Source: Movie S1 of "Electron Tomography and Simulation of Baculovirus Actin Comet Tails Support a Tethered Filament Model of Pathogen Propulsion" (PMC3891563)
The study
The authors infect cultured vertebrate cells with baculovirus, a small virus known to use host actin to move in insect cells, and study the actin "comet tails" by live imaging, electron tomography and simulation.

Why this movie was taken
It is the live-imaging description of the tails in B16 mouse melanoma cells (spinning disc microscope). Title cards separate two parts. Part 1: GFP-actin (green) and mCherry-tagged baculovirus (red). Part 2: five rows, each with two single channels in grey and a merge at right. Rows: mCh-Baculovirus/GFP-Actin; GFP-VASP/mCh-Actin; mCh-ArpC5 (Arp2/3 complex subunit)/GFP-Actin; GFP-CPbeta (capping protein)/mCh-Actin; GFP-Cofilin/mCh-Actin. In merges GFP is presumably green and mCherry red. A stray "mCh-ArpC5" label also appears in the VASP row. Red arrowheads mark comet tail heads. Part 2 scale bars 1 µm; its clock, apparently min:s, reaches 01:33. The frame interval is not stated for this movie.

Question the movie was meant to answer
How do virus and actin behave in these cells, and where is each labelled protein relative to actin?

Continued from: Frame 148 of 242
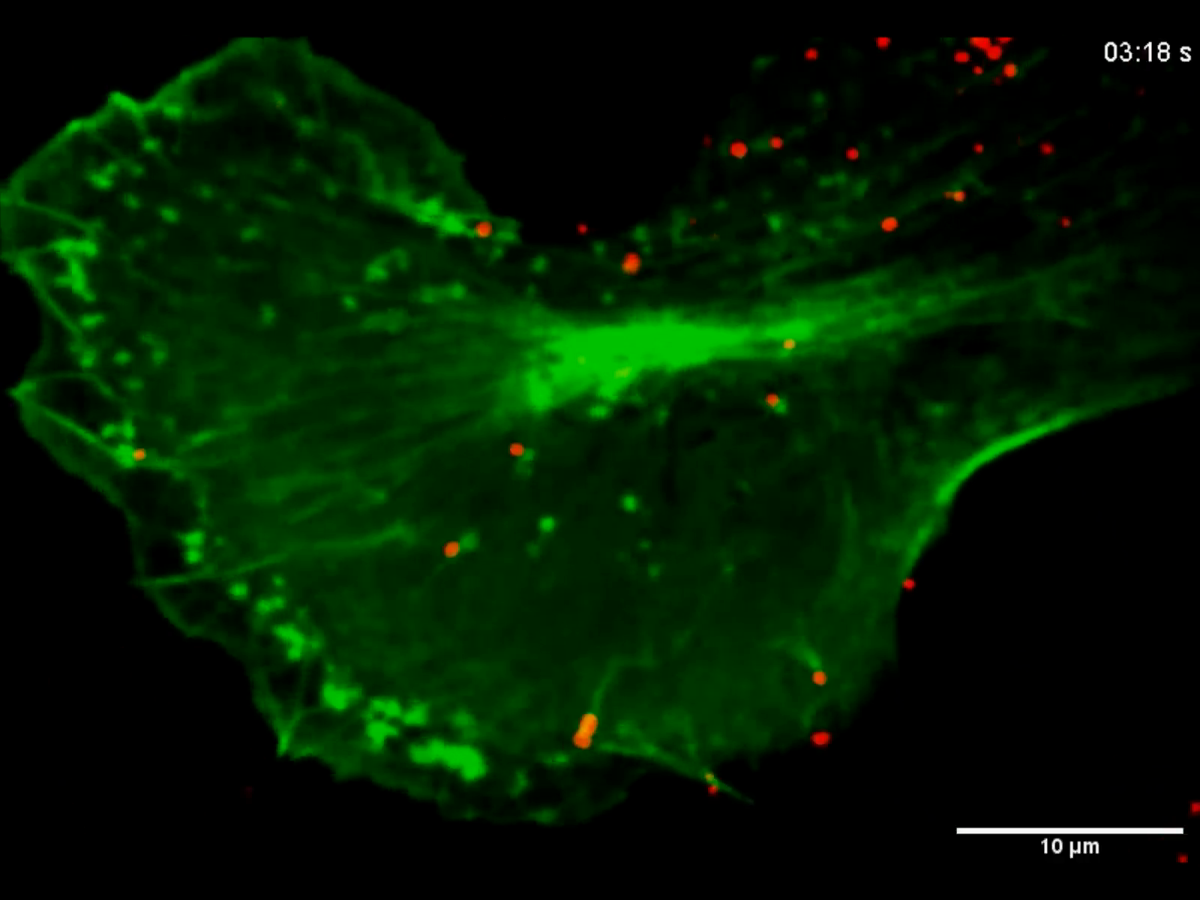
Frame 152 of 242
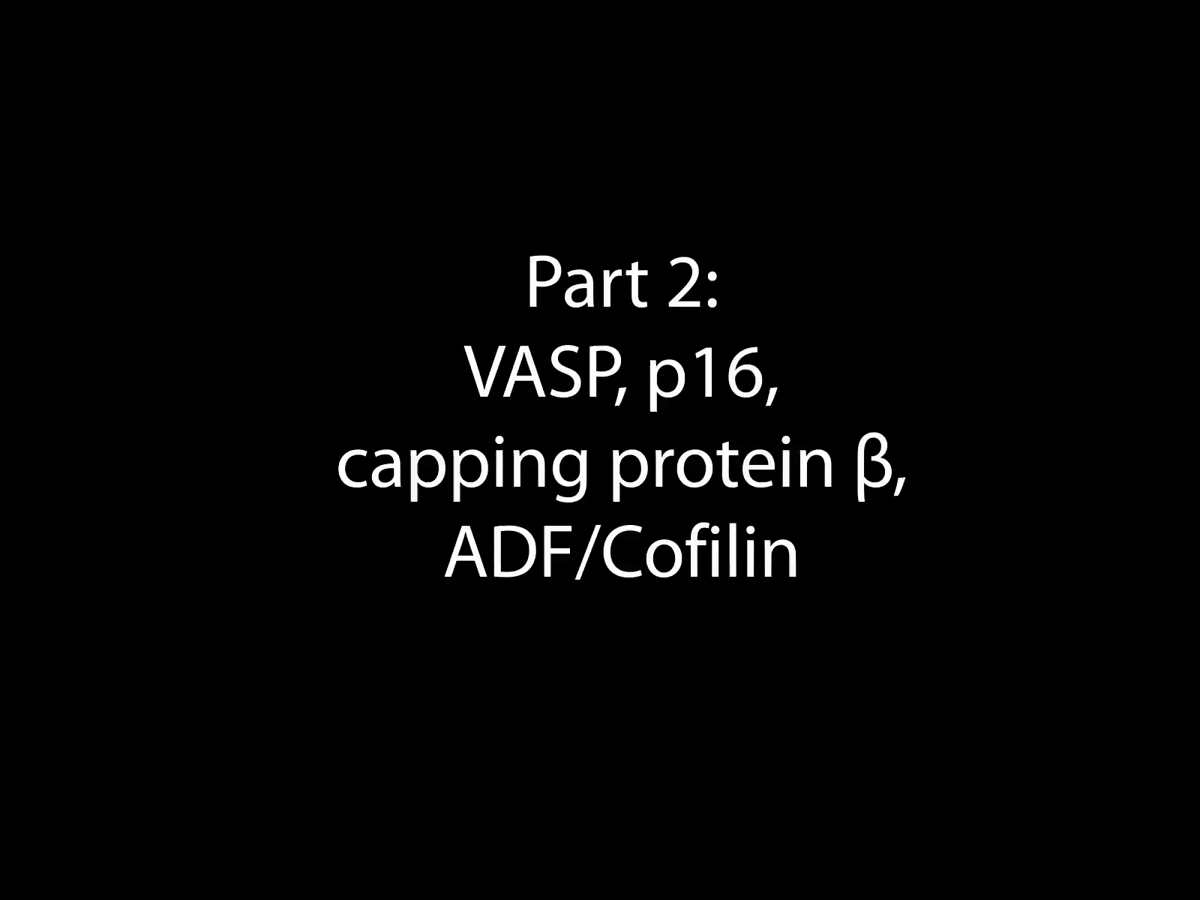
The movie adds no new image of the infected cell here: the viruses and tails are last seen at 03:18, and the Part 2 title card follows. Part 1 therefore leaves a mechanism to test, with assembly at the virus setting the pace and disassembly behind it setting tail length.

The card names the regulators that could do this. The p16 on it is ArpC5, a subunit of the Arp2/3 complex. If Arp2/3 builds branches at the capsid and remains in the network, ArpC5 should fill the tail and fade toward its older end. Capping protein should do much the same if it stops barbed ends soon after they form. If cofilin mainly takes apart aged filaments, its signal relative to actin should rise away from the virus. VASP should sit at the virus–tail junction if it helps elongation there, and be weak or absent if the virus does without it. None of this is visible yet.

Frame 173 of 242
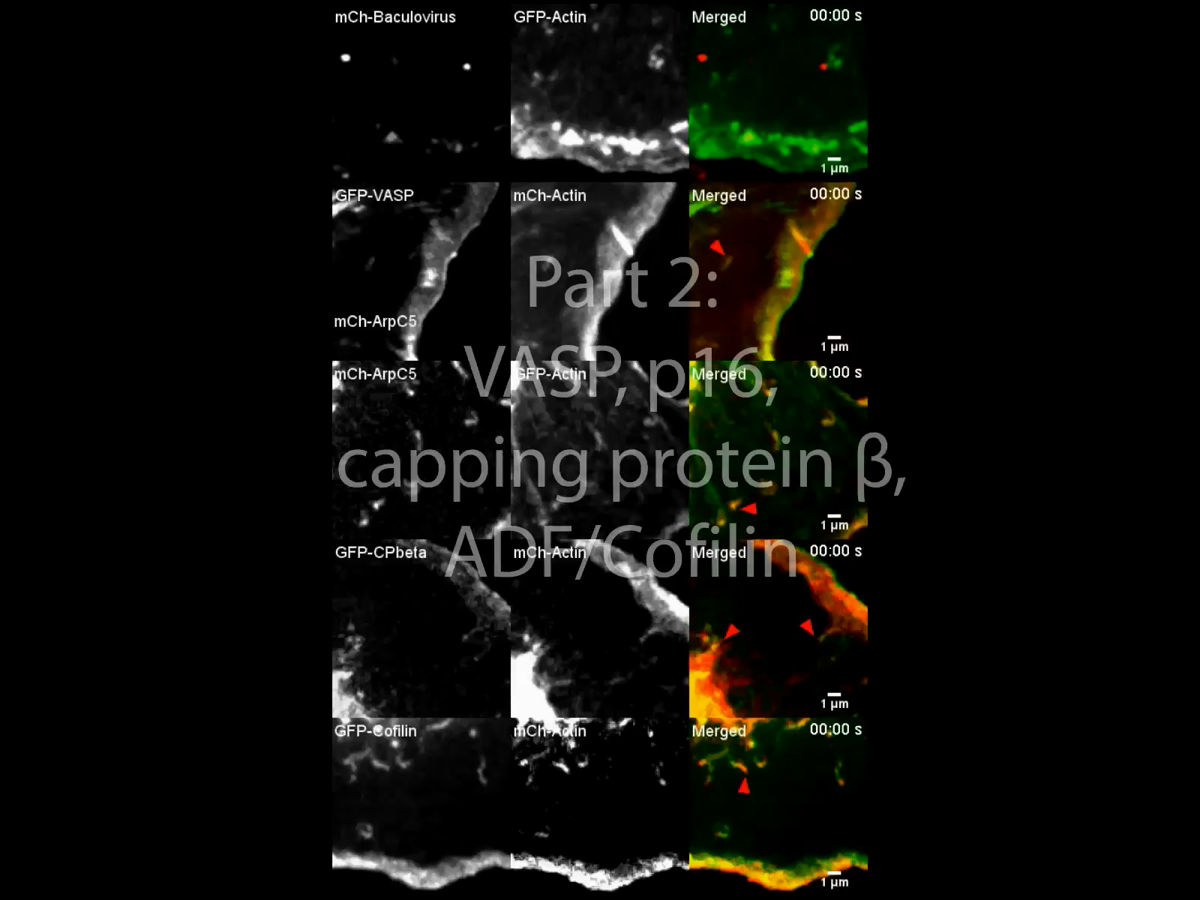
The regulators of branched actin assembly now appear on comet-like structures as well as in the cells' lamellipodia, so the baculovirus seems to borrow much of the same machinery. ArpC5 marks short, curved actin streaks inside the cell, as expected if Arp2/3 stays in the network it nucleates. Capping protein is faint but present near both marked heads. Cofilin labels much of the length of several curved tails, so it is not confined to their oldest ends, though its ratio to actin may still rise there. VASP is strong at the lamellipodium's outer edge and in bright patches, perhaps adhesions; in the marked comet it is fainter, lying over the actin streak.

In the virus row, one particle lies beside an actin patch and the other has none obvious. This row shows the lower rim of the first cell again, from about 69 s on its clock, so it adds no independent virus data. The regulator rows carry no virus label, so the arrowheads identify the heads. This is a single time point, seen through the fading title; movement must confirm direction and where each protein sits.

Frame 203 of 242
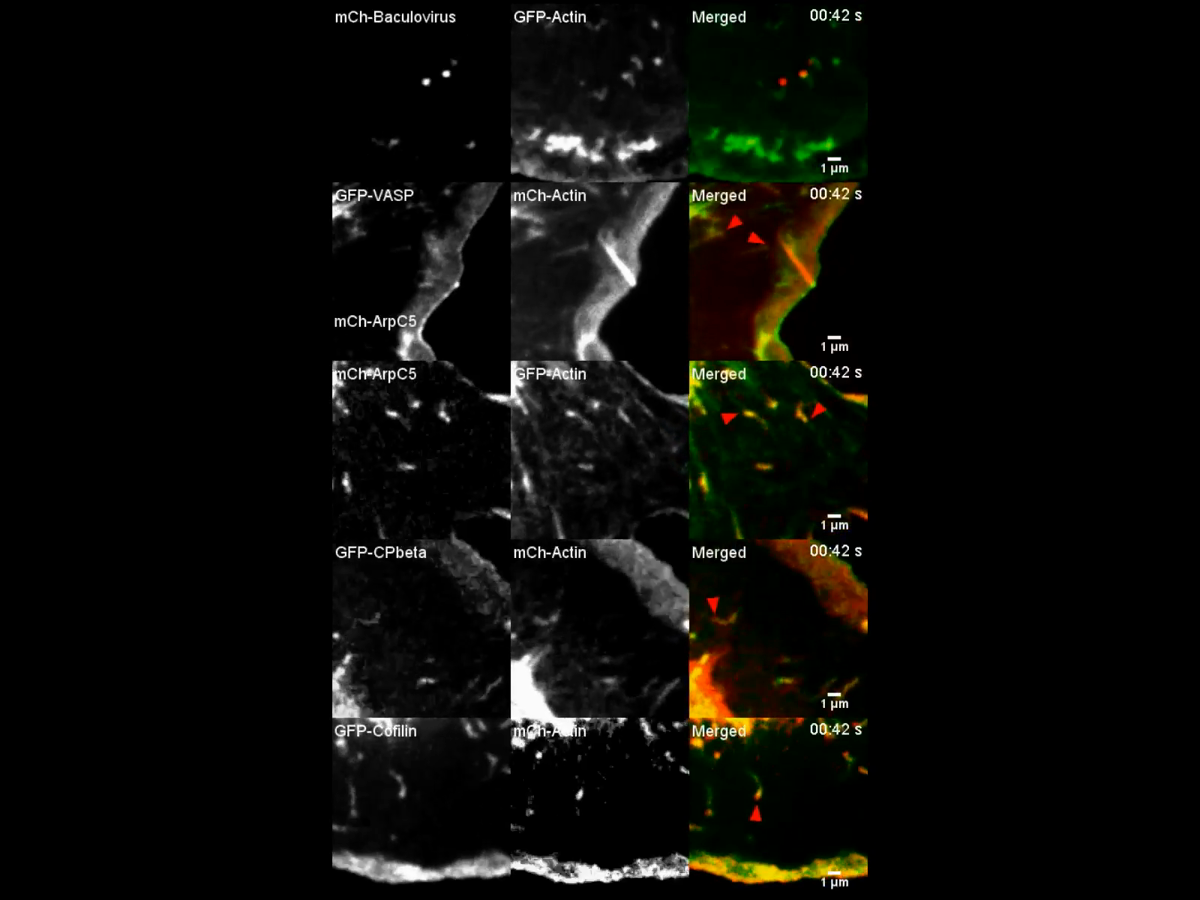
The tail now looks like a gradient of filament age, built at the head and dismantled behind. In the cofilin cell, actin in the marked comet peaks within about 0.5 µm of the head, while cofilin peaks slightly behind and extends farther back where actin is weak. Cofilin relative to actin therefore rises several-fold along the tail. That fits my prediction that cofilin binds ageing filaments, although the high contrast of the actin channel may exaggerate it. ArpC5 travels with the comets, seemingly strongest toward the head with actin reaching farther back. Capping protein follows even the curved tail, as expected if it stays on capped filaments.

VASP runs along the marked tail roughly in step with actin, with no spot at the head, whereas it forms a dot where an actin bundle meets the cell edge. So the virus probably does not gather VASP at its surface as a growing bundle tip does, but VASP in the tail could still help.

In the replayed first cell, a virus runs toward the patches behind the lamellipodium at about 0.4 µm/s, slows, and probably turns back by 33 s. Marked comets in the regulator cells mostly advance at only 0.05–0.15 µm/s, perhaps because of the tagged proteins, the individual cells or the choice of comets.

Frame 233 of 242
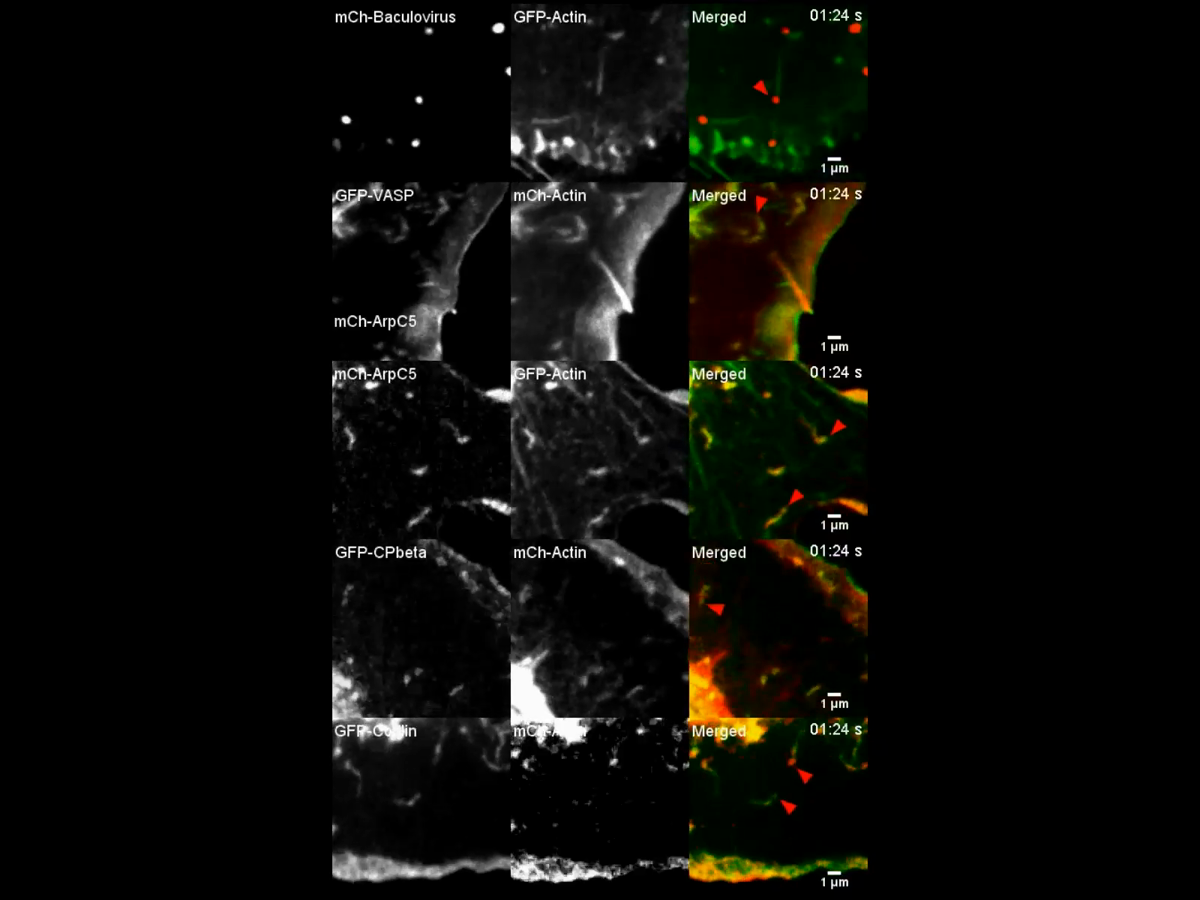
Actin assembly pushes the marked baculovirus toward the patches behind the lamellipodium and leaves a record of its path. It covers about 4 µm from 75 to 84 s, or 0.4–0.5 µm/s, and a thin, nearly straight tail at least 3 µm long lies behind it. Another virus runs ahead along almost the same path. Both belong to the first cell, replayed here, so they show path sharing there in close-up rather than in a second cell.

The age gradient holds in the cofilin cell. One comet turns sideways by 63 s, and by 84 s its cofilin streak persists with little visible actin. A second keeps an actin-rich head with cofilin trailing. ArpC5 extends along much of two marked tails, including a newly marked one, while capping protein fades with its slow comet.

VASP also labels a newer comet and a hooked tail, again along the actin and without a clear spot at the head. That leaves a role in tail elongation open, but does not show the virus needs it.

In the capping-protein cell, the lamellipodium narrows and gains actin-rich spots, probably by retracting and ruffling, so host remodelling continues independently.

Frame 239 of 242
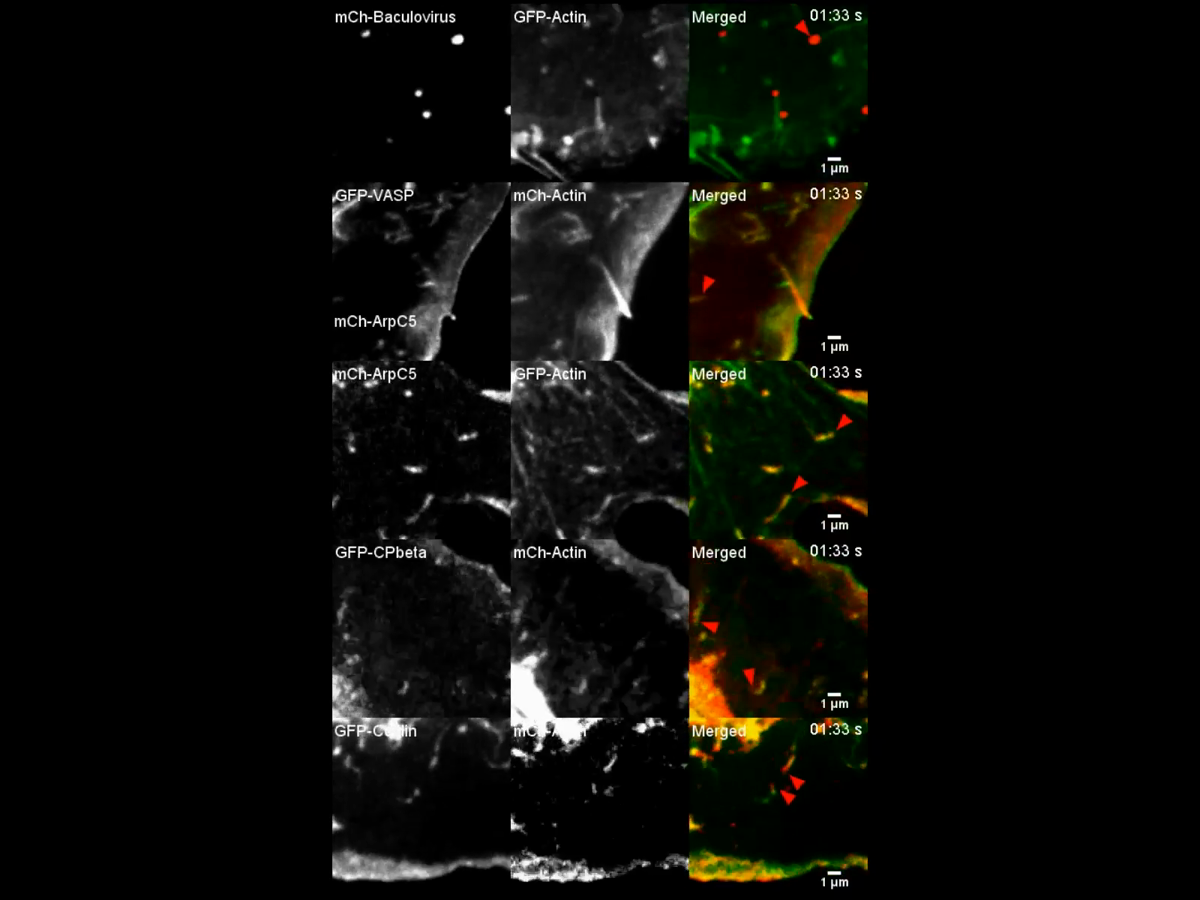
Direction reversal now appears alongside rapid tail replacement: two baculoviruses meet near the patches behind the lamellipodium, and by 93 s both are moving inward. They come too close to tell whether they pass or both turn back; passing fits a steady 0.4 µm/s for one, and then only the other turns. By 93 s, the old tail on the interior side has gone and a new streak lies below the upper virus, so assembly and disassembly rebuild the track within about 9 s. The large virus moves about 3 µm; its tail is hardly visible here, but it is the same particle that trailed a long tail in Part 1.

One ArpC5-labelled comet turns and loses its older bend: over 9 s ArpC5 there falls to about a quarter and actin to about half, suggesting that Arp2/3 leaves as the network comes apart. Capping protein overlaps actin along a newly marked curved tail, and VASP labels another short one.

In the cofilin cell, the comet that looked actin-poor regains an actin-rich head, so its dimming was probably a pause or loss of focus, rather than simple ageing.

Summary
Baculovirus appears to propel itself through the B16 cell by making host actin assemble against it. From other work, viral p78/83 activates Arp2/3, and growing branched filaments push the capsid while older network stays behind. In Part 1, most particles lack a clear tail at 0 s. By 24–30 s one curves through the interior ahead of a 2 µm tail. Another leaves one edge spike after 42 s, loops through the front with a bent tail and reaches the tip of a neighbouring spike by 72 s. Between about 63 and 114 s, several probably turn inward near the lamellipodium. By 186 s, two likely tracks have held about 0.4 µm/s for 48 s, one with a streak near 7 µm behind it; it then stops near the lower rim, and by 198 s the tail has shortened. Assembly therefore probably sets speed, and disassembly helps set length. The cell meanwhile advances, ruffles and retracts its rear. In Part 2 (0–93 s), the virus row replays the first cell, from about 69 s; in other cells ArpC5, capping protein, cofilin and, more faintly, VASP occupy comet tails.

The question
Partly answered. Viruses lead actin tails, move at roughly 0.3–0.5 µm/s, stop and turn (frames 43, 60, 83, 141, 233), though many show no resolvable tail, and all the virus-labelled data come from one cell. ArpC5 overlaps actin along much of the tail, seemingly strongest toward the head (frames 173, 203, 239). Capping protein overlaps curved tails faintly (frames 203, 239). Cofilin occupies much of the tail, and its ratio to actin rises several-fold behind the actin-rich head (frame 203), although one comet's recovery by frame 239 weakens a simple ageing reading. VASP follows actin along tails without a head spot (frames 203, 233, 239). The regulator rows carry no virus label, and the movie tests neither requirement nor filament architecture.

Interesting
1. Viruses apparently reuse paths, turn back near the lamellipodium, and enter edge spikes; one visits two spikes in turn (frames 60, 83, 111, 239). Old tails, bundles or dense actin may guide them. Fairly sure of shared paths and the spike visits, less of reversals, because particles cross. Test: track sparse viruses in 3D at faster intervals, and compare with cells whose lamellipodia or spikes are suppressed.

2. Tails range from about 2 to at least 5 µm at similar speeds, and a stopped virus's tail still shortens (frames 43, 141, 148). Disassembly may run independently of propulsion; the longest tail's unusually large particle could also be a virus cluster, and a crossing virus may have added its outer part. Fairly sure of the difference, unsure of the cause. Test: photoactivate actin in tails and measure decay with cofilin depleted, alongside particle brightness.

3. Marked comets in regulator cells mostly advance at only 0.05–0.15 µm/s (frame 203), against about 0.4 µm/s for viruses in the first cell. Tagged proteins may slow assembly, that cell may be fast, or slower comets were chosen. Low confidence, since few comets and cells are shown. Test: measure virus speed against expression level, including knock-in tags.

